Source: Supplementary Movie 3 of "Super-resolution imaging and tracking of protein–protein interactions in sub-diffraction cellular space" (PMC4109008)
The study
The authors split the photoconvertible fluorescent protein mEos3.2 into two dark halves that can refold and fluoresce when two proteins carrying them interact. They use it in Escherichia coli to study EF-Tu (a translation factor) and MreB (an actin homologue involved in cell shape maintenance).

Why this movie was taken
It is part of a test of what continuous expression of the pair does to the bacteria. The live E. coli over-express MreB and EF-Tu fused to the split halves (MreB-mEosC and mEosN-EF-Tu; in the paper's strains expression is induced with IPTG). It is a single greyscale transmitted-light view, judging by the frames; no fluorescence channel is evident. The exact light mode, medium and mounting are not stated for this movie. The printed clock (hours:minutes) runs from 00:00 to 06:20 over 77 frames, so about 5 min per frame if evenly spaced. Scale bar 5 µm. No control strain is shown.

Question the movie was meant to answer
How do the cells grow, divide and look over several hours while they express the two fusion proteins?

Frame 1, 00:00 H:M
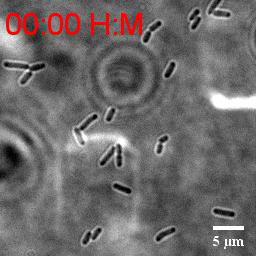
These E. coli are growing as separate short rods, and many have just finished dividing. Each cell lengthens by inserting new peptidoglycan along its side wall, at sites organised by membrane-bound MreB filaments, and then splits at mid-cell when the FtsZ-based division machinery builds two new poles. EF-Tu, one of the most abundant bacterial proteins, delivers aminoacyl-tRNA to ribosomes; other work links it to MreB as well. The cells here carry extra copies of both, fused to the mEos halves, so the movie asks whether that load slows growth, blocks division or spoils the rod shape. Surplus or poorly functional MreB could disturb wall synthesis and division, while the cost of expression alone could slow growth.

For now, shape control looks intact: the rods are roughly 2–4 µm long, of even width, with rounded poles and no filaments or bulges. Several sit end to end in pairs, often bent at the junction, as expected of sisters at or just after separation, and one rod shows faint constrictions. One cell beside the bright arc is much paler than its neighbours; it may have lost cytoplasm, but the arc's glare could also explain this. How much fusion protein has accumulated cannot be read without fluorescence.

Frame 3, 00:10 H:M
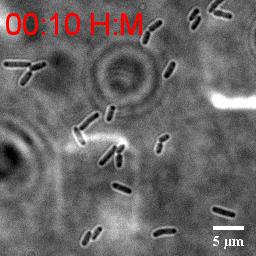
The division machinery is still completing its work under the fusion-protein load. The rod beneath the bright arc, next to its slanted neighbour, was a single straight body with faint constrictions at the start; by 00:05 it had become two short cells bent at a clear junction, and they stay that way at 00:10. The septum was probably already nearly built, and amidases then split the peptidoglycan shared by the two new poles. A bend appearing within one 5-min interval fits an abrupt final separation, although the frames cannot show whether the last envelope link has broken.

Side-wall synthesis also continues: many rods lengthen by roughly 5–10% without obvious widening, so the MreB-guided machinery still directs growth along the long axis. Ten minutes is too short for a reliable growth rate. The curved rod near the scale bar swivels, probably because it is loosely held. The pale cell keeps its outline, with no visible collapse, so loss of cytoplasm remains unproven.

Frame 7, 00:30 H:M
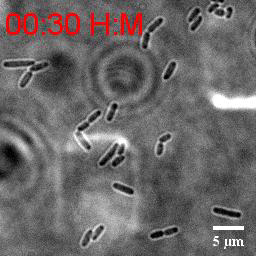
Septation is now finishing in several mother cells, so the fusion proteins have not blocked FtsZ-driven division. The curved rod near the scale bar pinches at mid-cell by 00:20 and is two end-to-end cells by 00:30. The rod touching the pale cell splits near its middle at about 00:20–00:25, and a cell at the top edge becomes a bent pair by 00:25. Such abrupt bending probably marks amidases cutting the last shared peptidoglycan. Under the arc, the lower sister swings sharply away from its partner, which supports the earlier reading of separation.

Many rods lengthen by roughly 10–20% in 20 min, while their width rises by less than about 0.1 µm, so most new wall still goes into length along the side wall. That suggests a length-doubling time of around 1.5–2 h, but the isolated rod below the arc gains only about 6%. The small gain in width is near the limit of what the frames resolve. Without a control, slowness cannot be blamed on expression. The pale cell also appears to lengthen, making my earlier suggestion of lost cytoplasm less likely than glare.

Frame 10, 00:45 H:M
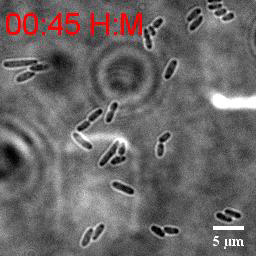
Septation and sister separation continue, so division keeps pace with growth despite the two fusion proteins. The rod above the scale bar, still a single body about 4.5 µm long at 00:30, constricts by 00:35, is a distinct end-to-end pair by 00:40 and has slipped into a staggered side-by-side pair by 00:45. The septum was probably well advanced before it became visible. In the bent pair beside the clock, the upper sister splits again by 00:40, and the chain folds into a zigzag. The rod below the large ring is now pinched near mid-cell.

Slipping and folding suggest that only a pole contact, or nothing, still links the sisters, so growth pressure can buckle the junction; surface adhesion or drift may contribute. Daughters remain even rods, arguing against gross loss of MreB-guided shape control.

Timing varies: the long rod at the left edge reaches about 5.5 µm without a clear septum, too little to call a division block. The pale cell keeps its intact, rod-shaped outline but stays pale, so its state remains unresolved.

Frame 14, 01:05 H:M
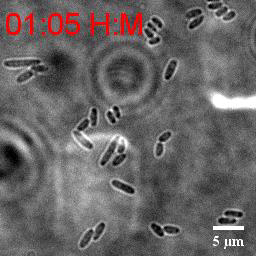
The cells keep dividing, but their growth is starting to turn from length into width. Over these 20 min most tracked rods lengthen by only about 0–10%, while they widen by roughly 10%, including isolated rods whose two poles both stay sharp. MreB-guided insertion normally holds width steady during elongation, so this is the first sign that shape control may be loosening. The change is uneven: the young sisters above the scale bar remain slim.

In the family beside the clock, the lower sister splits about 10 minutes after the upper one. By 01:05 there are four short daughters, with the lowest swung out of line. The pinched rod below the large ring completes the sequence its constriction predicted: it is still straight at 00:50, folded into a sharp V at 00:55, and side by side by 01:00. Envelope fission probably frees the new poles within minutes, after slower septum building.

Next to the pale cell, the outer sister tips one way at 00:50, then swings back past its original line by 00:55. That reversal suggests a loose polar hinge moved by fluid or drift, so my earlier emphasis on growth pressure was too strong for this pair. The long left-edge cell reaches about 6 µm, still without a clear septum; delayed division is possible, but unproven.

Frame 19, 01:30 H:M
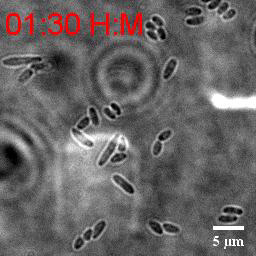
The cells are now growing mainly in width. In 25 min most tracked rods gain only about 0–5% in length but roughly 15% in width, and their projected area still rises, so growth has changed direction rather than simply slowed. Focus alone fits poorly: both poles of several rods remain sharp, the edge fringe keeps nearly the same thickness while its two sides move apart, and the sisters above the scale bar stay slim in the same field. In other work, inhibiting MreB with A22 makes E. coli wider and gradually shorter while growth rate is unaffected for at least the first hour (PMC12528386). Loss of MreB guidance through the surplus fusion is therefore a good candidate here, but without a control, growth conditions or light stress remain possible.

FtsZ-driven division continues. In the pair at the lower left, the lower sister constricts by about 01:15–01:20 and becomes two short daughters by 01:25–01:30, while the upper sister stays undivided. As before, septation runs on slightly different schedules in sisters. The lowest daughter of the family beside the clock folds against its sisters by 01:25, making a compact four-cell cluster; poles that are only loosely attached, or already free, would allow this. The left-edge rod reaches about 6.5 µm without a clear septum, and the two cells beneath it blur, probably by tilting.

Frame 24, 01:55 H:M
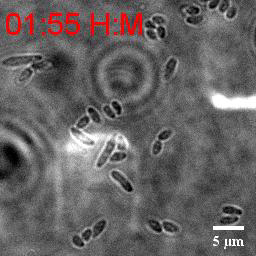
The long left-edge rod finally divides, and it does so off-centre. At 01:40 its body is continuous; by 01:45 a pale gap appears about three quarters of the way along it, and at 01:50–01:55 the gap crosses the whole body, leaving a short inner daughter of about 1.5 µm beside an outer part of nearly 5 µm. A fringe from the cells beneath may sharpen the gap, but the gap forms in one place and persists, so a septum is the simplest reading. FtsZ-directed septation is therefore still working in a cell that had delayed it. The off-centre site could reflect disturbed nucleoid placement; in other work E. coli leaving exponential phase also divides asymmetrically (PMC12706056).

Widening continues in most other cells, typically by about 10–15%, at nearly constant length. The sisters above the scale bar, slim until now, widen abruptly by about 0.3 µm. The isolated rod below the arc still lengthens by about 10%, so elongation has not stopped everywhere. Some free poles fade while the opposite pole stays dark, as in the top-edge pair, probably because those cells begin to tip out of the focal plane; their lengths are becoming minimum values.

The outermost daughter of the lower-left trio tilts away from its sister by about 01:40–01:45, as expected of poles held loosely or already free. Interiors look mottled; this might reflect aggregates, condensed nucleoids or only tilt and focus. The pale cell keeps its outline without clear growth, so its viability is again doubtful.

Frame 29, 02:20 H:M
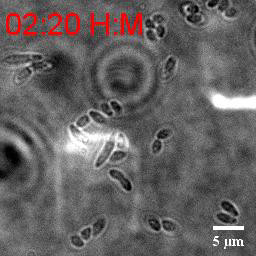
Division continues while the cells widen: the isolated rod below the pale cell's group now starts to septate with little further lengthening. It is almost straight at 01:55, notches and bends slightly by about 02:00–02:05 and has a mid-cell waist by 02:20, at about 4.5 µm. FtsZ-directed synthesis is probably building poles from length gained earlier. The two halves are not yet separate. In the left-edge rod, the gap that formed off-centre persists at the same place, which supports a completed or nearly completed septum between a short inner and a long outer daughter.

Most cells with both edges visible widen by another 5–20%, including the lower cell of the central pair and the sisters above the scale bar, with no matching gain in length. Shape control by MreB is therefore probably weakened, although the cause is not shown. Tilt now limits the reading: the isolated rod beside the large ring keeps one pole dark while the other dissolves into fringes, so it is tipping out of plane and its apparent shortening is not real shrinkage.

The outer sister beyond the pale cell swings toward the neighbouring pair by 02:05 and stays there, and the pair above the scale bar rotates together. The pale cell's far half loses its clean outline from about 02:10, where a small rounded feature appears; envelope damage or blebbing is possible, though glare prevents a firm reading.

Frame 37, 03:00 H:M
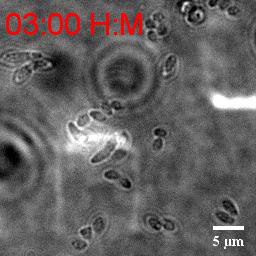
The isolated rod below the pale cell's group keeps septating slowly: its waist deepens, the body bends distinctly by 02:40–02:45, and by 03:00 it looks like two oval halves at an angle, a little under 5 µm end to end. From the first notch near 02:00 this has taken about an hour, whereas earlier divisions showed only minutes of visible constriction. In other work MreB binds FtsZ, and this contact is critical for the switch from elongation to division (PMC6946637), so surplus MreB fusion could slow the septum; a shortage of precursors or energy could do the same. The link between the halves may remain.

Both halves are also broader than the rod they came from, as are the sisters above the scale bar, so widening probably continues. It can no longer be measured well in most other cells, because rings spread around them as they tip or leave the focal plane. The outer daughter at the left edge and the sister below it look broad and lens-shaped mainly through this doubled halo, and their mottled interiors cannot be separated from it.

At the top edge, one oval cell becomes a ring with a bright centre by 02:55, probably by tipping onto its pole rather than truly rounding up. The pale cell shows no progressive collapse, which weakens my blebbing suggestion.

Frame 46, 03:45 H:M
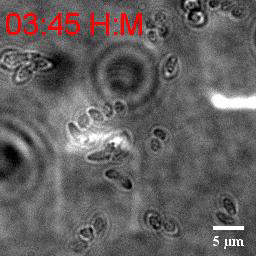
Sister junctions still form or loosen, while growth itself becomes hard to read. A straight rod roughly 5 µm long just below the bright arc folds by 03:10 into a long lower part and a shorter body under the glare, and it keeps that angle to 03:45. A sudden bend fits late septation followed by loosening of the shared wall. The glare hides the joint, so I cannot confirm a new division or exclude a partner tipping over it.

The isolated pair below that group bends less by 03:20 and now looks like one body with a shallower waist, still just under 5 µm long. Its halves are therefore probably still joined, although rotation could mask the cleft. This is the one cell that stays nearly in the focal plane, and it shows little or no lengthening over these 45 min.

For most other cells the spreading rings mean that neither length nor width can be trusted, so I cannot say whether they are still growing. The left-edge cells look more granular and irregular in outline; aggregates, condensed nucleoids or disturbed wall shape are possible, but defocus alone could produce this. Other cells tilt: the end cell of the chain above the arc turns rounder by 03:45, probably by tipping toward its pole.

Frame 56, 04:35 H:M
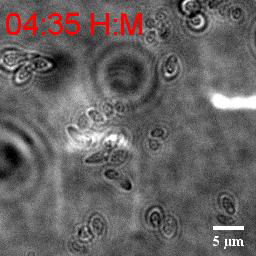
No daughter pair clearly finishes dividing over these 50 min, and growth can be followed only in the waisted pair below the bright arc. That pair is about 5 µm long and still joined, with a rounder upper half; any lengthening is within the uncertainty of its blurred ends. Its septation has slowed greatly or paused. FtsZ-directed pole building needs peptidoglycan precursors and energy, so a shortage could hold it back, as could interference from surplus MreB; rotation could also hide a cleft.

The left-edge group keeps its arrangement: the broad outer daughter, lens-shaped and ringed by fringes, lies outside the septum gap that formed there earlier, and narrows where it meets its neighbours. Its outline now comes mainly from defocus, so it gives no evidence of new wall growth or new constriction.

Elsewhere, loosely held sisters reorient. The outer sister of the bottom pair swings by about 04:20 to lie alongside its partner, and the upper cell of the central pair turns by 04:35. Most cells are now oval with concentric rings, which tilting and loss of focus both produce. The earlier widening, measured while edges were sharp, is better evidence of altered shape control than this late roundness.

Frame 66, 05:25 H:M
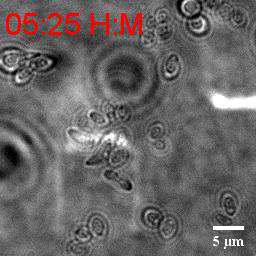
The system shows no clear division over this interval. The halves of the waisted cell below the bright arc now seem joined by a narrower neck, giving a dumbbell of about 5–5.5 µm. FtsZ-directed wall synthesis may be creeping on, but a small rotation could expose an existing neck more clearly, and the change is too slight to choose. This cell has lengthened little, if at all, while its neighbours are too blurred by fringes for their growth to be judged.

The pale cell now shows a nearly continuous rod outline, including its far half, which argues against the envelope damage I suggested. An intact outline does not prove it is alive.

Loosely held sisters account for most other changes. The upper cell of the central pair turns upright, the tapered rod under the arc swings back toward its upper neighbour, and one cell of the bottom-middle pair turns and looks rounder by 05:25. The left-edge cells stay broad and lens-shaped; their rings prevent any judgement on whether shape control is still changing.

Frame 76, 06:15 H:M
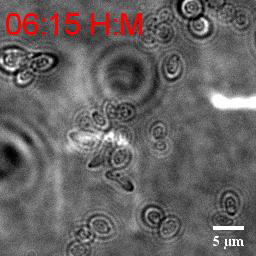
No cell clearly divides, bursts or forms a long filament in this interval, but the frames no longer report growth for most of them. The waisted cell below the bright arc is about 5–5.5 µm long, and its neck looks shallower from about 05:50 onward. Since a septum rarely reopens, rotation probably exposed the neck at 05:25, so I withdraw that narrowing as evidence for creeping septation. A compact dark body, roughly half a micrometre across, stands out inside its upper half from about 05:35 to 06:15. It keeps its place through several frames, so it is probably a real dense inclusion; a protein aggregate is possible, but a storage granule or an optical fringe cannot be excluded.

In the left-edge group, the outer daughter keeps a closed outline meeting its neighbours at a narrow point, as expected after the earlier septum there. Other cells mostly reorient: the upper cell of the lower-left trio swings sideways.

Most other cells are ovals or rings of concentric fringes, standing tilted or out of the focal plane. Their rounded look therefore adds little to the widening seen earlier, when edges were sharp. Disturbed MreB-guided wall synthesis remains a plausible cause of that widening, but without a control, nutrients, light and mounting remain alternatives.

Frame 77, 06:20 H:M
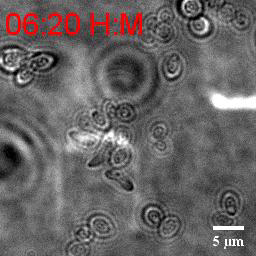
The cells do not visibly change over this last 5-min step: none clearly divides or lyses. The waisted cell below the bright arc keeps its length of about 5.5 µm, with no deeper neck, and the compact dark body in its upper half is still there, which favours a real inclusion over a passing fringe. The left-edge group keeps its three-lobed arrangement.

Small differences in the fringes of the central pair and of the pair beneath the large ring are within what slight tilting or focus change would give. They say nothing reliable about wall shape, so roundness in these frames is weak evidence for lost MreB function.

The movie therefore shows early elongation and division, then a turn toward widening with a few slow or off-centre divisions, and finally cells too far out of focus to measure. It cannot show whether the late cells are growing or viable, or whether the fusion proteins caused the change.

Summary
*E. coli* grows by inserting peptidoglycan along its side wall, guided by MreB filaments, and divides when FtsZ-directed synthesis builds two new poles. EF-Tu supplies aminoacyl-tRNA to ribosomes, so both fusions could load central processes.

From 00:00 to about 00:45 the cells lengthened as slim rods and septated repeatedly, with sisters bending, folding or slipping side by side. From about 00:45 growth turned from length into width: between 01:05 and 01:30 most tracked rods gained 0–5% in length but about 15% in width, and apparent widths rose from about 0.7 µm at the start to about 1.2–1.3 µm by 02:20. Projected area still rose up to about 01:55 in several cells, so growth had not stopped then. Division continued: the long left-edge rod split off-centre at 01:45–01:55, and the rod below the bright arc formed a waist from about 02:00 that was never clearly completed. The field went from roughly 22 to over 30 distinguishable bodies, most of the gain coming before 01:30.

From about 01:45, and strongly after 02:20, cells tipped or left the focal plane, one pole fading before the other. Their late oval and ringed look is therefore not a measure of shape, and only the waisted cell could be followed; it went from about 4.5 µm (02:20) to 5–5.5 µm (06:20). I saw no clear lysis and no long filaments.

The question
The movie answers this partly. Cells carrying the pair can grow and divide early: compare 00:00 with 00:45, where several rods have become pairs. They do not keep their shape: compare the slim rods at 00:00 with the shorter, visibly wider cells at 01:30 and 02:20, while edges are still mostly sharp. Division becomes rarer, slower and in one case off-centre after 01:30. Between 03:45 and 06:20 no division clearly finishes, but defocus hides whether most cells are growing. The movie does not show why. With no control strain, no fluorescence and no stated induction time, the fusions cannot be separated from nutrients, light or mounting, and viability is unknown.

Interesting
1. Growth changed direction before it became unreadable: width rose while length stayed flat. In other work MreB inhibition by A22 widens and gradually shortens *E. coli* with growth rate unaffected for at least the first hour (PMC12528386), so impaired MreB guidance fits. Moderately sure of the widening, less of the cause. Test with induced and uninduced cells, and each fusion alone, using z-stacks, a membrane dye and fluorescent D-amino acids.

2. Widening differed between cells: the sisters above the scale bar stayed slim to 01:30 while an isolated rod in the same field had widened by about half, then they widened too. A field-wide focus drift fits poorly; uneven fusion levels could set when MreB function fails in each cell. Low to moderate confidence. Test by comparing width with each cell's reconstituted mEos signal, calibrated against total fusion levels.

3. Late septation was abnormal: one off-centre division at 01:45–01:55 and one waist still unfinished after four hours. MreB binds FtsZ and this contact is critical for the switch to division (PMC6946637), so surplus MreB could interfere; but asymmetric and reductive divisions also occur as *E. coli* leaves exponential phase (PMC12706056). Low confidence, from two cells. Test with FtsZ and DNA imaging in constantly fed cells.

4. A compact dark body appeared in the waisted cell late (clear from 05:35), and other interiors looked mottled from about 01:55. Aggregates, storage granules or fringes are possible. Low confidence. Test with an aggregate marker such as IbpA fused to a spectrally distinct fluorescent protein, DNA staining, a viability stain and regrowth without inducer.

